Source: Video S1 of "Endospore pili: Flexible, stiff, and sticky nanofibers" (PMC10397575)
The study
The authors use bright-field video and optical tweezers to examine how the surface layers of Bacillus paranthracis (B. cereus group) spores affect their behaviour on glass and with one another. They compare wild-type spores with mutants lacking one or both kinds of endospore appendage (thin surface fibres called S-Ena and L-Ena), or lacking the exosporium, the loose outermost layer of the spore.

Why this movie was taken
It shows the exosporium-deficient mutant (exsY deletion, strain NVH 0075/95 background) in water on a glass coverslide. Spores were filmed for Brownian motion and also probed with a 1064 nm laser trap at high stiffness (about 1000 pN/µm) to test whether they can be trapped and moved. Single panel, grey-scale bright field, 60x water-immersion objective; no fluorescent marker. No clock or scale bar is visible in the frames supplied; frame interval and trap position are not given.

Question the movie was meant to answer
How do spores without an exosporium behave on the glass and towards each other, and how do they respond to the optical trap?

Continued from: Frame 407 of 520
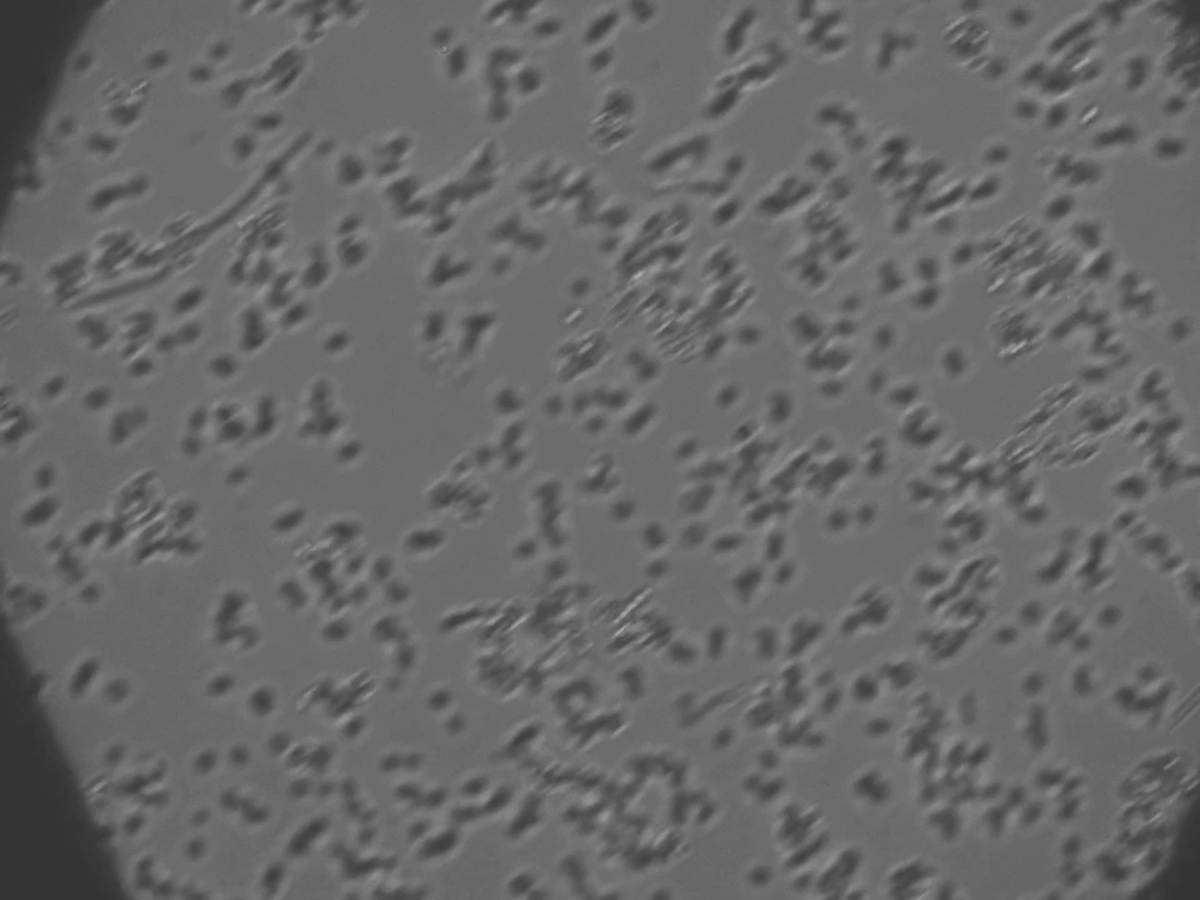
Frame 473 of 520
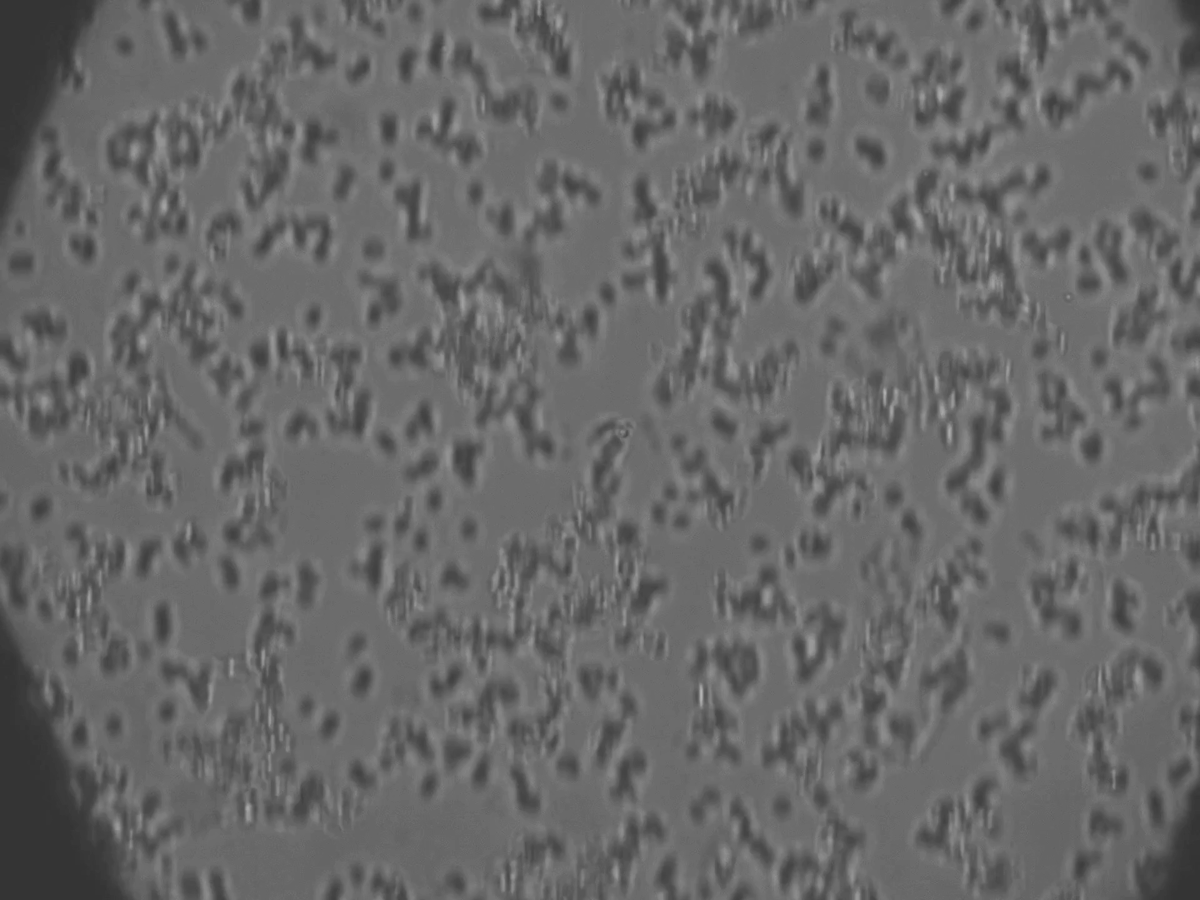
The trap now pulls a lone spore off the glass and carries it. As the slide moves steadily past, one isolated spore (or tight pair), previously at rest in open glass, turns into a small sharp ring at the fixed mid-field point. It then stays at that point while the glass and every neighbour move on by more than a spore length, leaving its old place empty, and by the last frame it is touching the tip of an approaching short chain. This singleton's hold on glass was therefore weaker than the trap, unlike that of spores that passed under it unmoved.

Clumps met earlier on the way responded without coming apart. The end spore of a loose row was tipped upright and drawn inward. A short arm of another clump was caught, its tip staying at the point while its base moved on, then folded into a more compact group and kept that shape. Other chains lit up at the point and passed on little changed. The crispness there is partly because the surrounding moving image is smoothed, so the change of position is the firmer evidence for the trap.

Everywhere else, singles, chains and packs keep their spacing. The incoming area is somewhat more crowded, with blurred masses that probably stand well above the glass; uneven deposition could explain this.

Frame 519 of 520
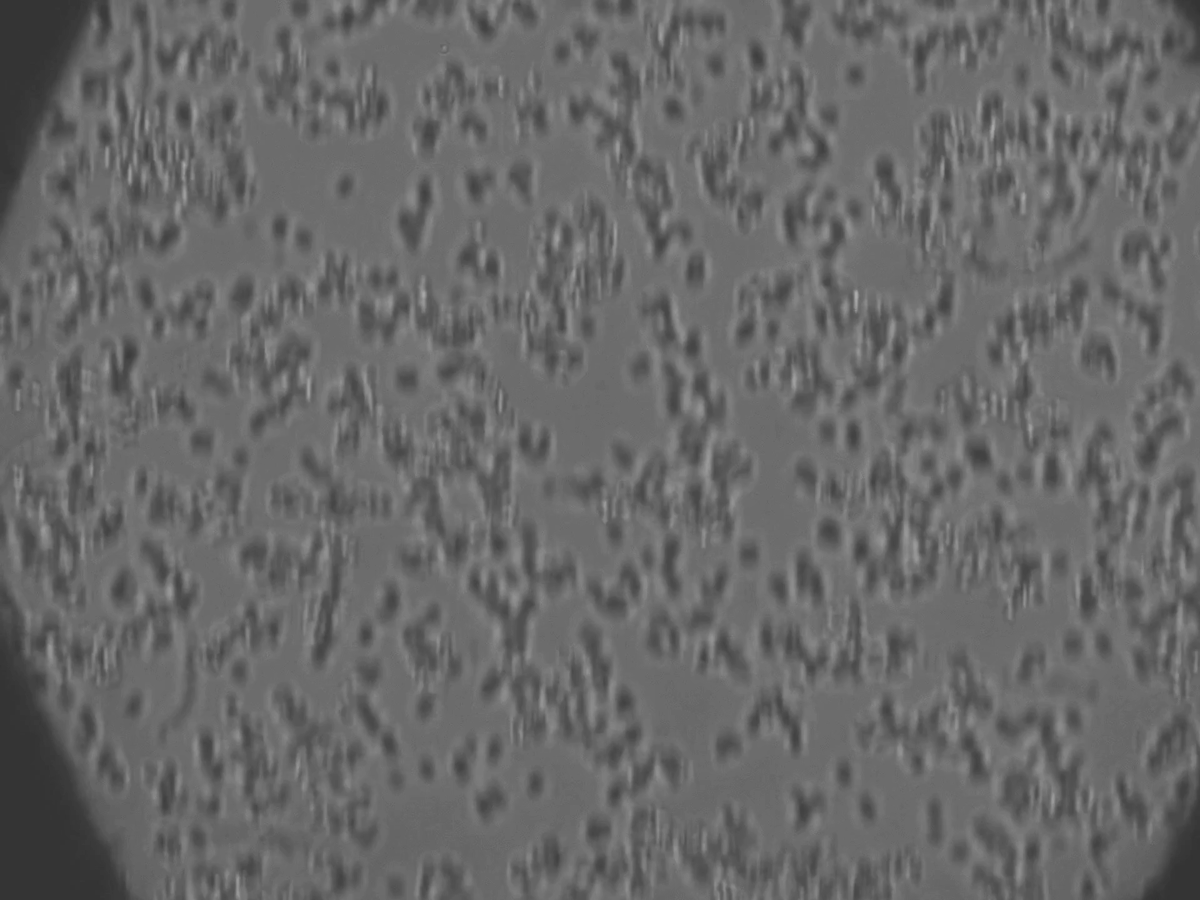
The carried spore ends up on its neighbours. It stays at the fixed point until the glass has moved about three spore lengths from where it was lifted, and then travels off with the short chain, whose tip has changed shape; the spot it came from remains empty. It has probably stuck to the chain on contact, because the trap lets go of it there and it does not drift away.

A loose row of a few spores is next swept against the clump beside it and stays there. Later, chains and pack edges show sharp bright spores as they cross the point and then move on in much the same arrangement. The trap thus shifts weakly held spores but leaves well-connected ones in place, at a speed that gives each only a frame or two in the beam.

Elsewhere singles, packs and curved filaments keep their spacing. The last area is crowded, with separate clumps, singles and open glass still distinguishable, about as densely covered as the first.

Overall, spores lacking the exosporium form a mostly adherent, cohesive layer: raised or loosely held spores can be turned, folded and occasionally carried, and they tend to end up bound to others. The cause remains a guess. In other work exsY-deficient spores were less hydrophobic than wild type and adhered least to glass, while keeping S-Enas [PMC12628813], so hydrophobic coat contact is not the obvious explanation; S-Ena or coat-protein contacts are alternatives.

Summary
Dormant spores have no active motility, so heat, flow, slide transport and the laser are what can move them. From other work, exsY-deficient spores of this strain lose L-Enas and nearly all exosporium but keep coat-anchored S-Enas [PMC12628813]. From frame 1 they sit as singles, chains and multilayered clumps; most singles stay still, while raised clump ends sway. Through every slide movement, spores away from mid-field travel as one pattern. At one fixed mid-field point, where the trap must lie, spores respond repeatedly from about frame 56. Clumps flatten, bridge and fold (frames 56–133); a chain end, a flank spore and a hanging arm are turned or packed in (169–215); spores inside a pack rotate (282–300). At faster slide speeds a pair is relocated beside a pack (362–372), a clump arm is folded (455–461), and a lone spore is pulled off the glass and carried about three spore lengths onto a chain (471–475). New shapes generally persist. Aggregation is similar across all areas visited. The frames carry no clock.

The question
The movie answers much of it. Spores without an exosporium are mostly immobile on the glass and cohesive with each other: singles, chains and packs keep their places at rest and during transport (frames 67, 199, 407, 519). The trap does act on them: it turns raised spores, folds clumps and gathers loose ones, usually without separating them. One lone spore was carried (frames 471–475), so attachment to glass varies; two other low-lying spores passed under the trap unmoved (402–404). Trapped spores tended to end up against neighbours and stay. The beam itself, its on-times, power and the frame rate are not shown, and late in the movie each spore is under the trap for only a frame or two, so forces cannot be compared. Without wild type here, the movie cannot show that exosporium loss causes this.

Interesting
1. Many immobile singles lie between large clumps (frames 1, 133, 337), yet one was lifted by the trap (471). Clumps may form in suspension and land whole, while singles stick with varying strength where they settle. High confidence that most singles are held; low on the order of events. In other work exsY-deficient spores adhered least to glass [PMC12628813], so adhesion may depend on how long spores have settled. Test: measure clump sizes in suspension, then trap single spores at set times after landing on plain and passivated glass.

2. Raised spores yield first and then stay where they are put (frames 56–133, 204–215, 282–300, 479–483). Spore-to-spore contacts may work as pivots that re-form on touch, perhaps through S-Enas or coat proteins; hydrophobic contact seems less likely, because exsY-deficient spores were less hydrophobic than wild type [PMC12628813]. High confidence in the rearrangements; low on the molecular cause. Test: repeat with a mutant lacking both exosporium and S-Enas, and press two trapped spores together to measure the force that separates them.

3. Flexible strands and a thick filament lie among the spores (frames 1, 223–265, 306–345, 407); one was held at the trap point while its lower end stayed attached. They could be mother-cell envelopes or misassembled exosporium sheets, either possibly bridging spores. Confident that some are flexible and can be pulled by the trap; identity is a guess. Test: membrane and cell-wall dyes, exosporium antibodies, electron microscopy, and checking whether washing reduces clumping.

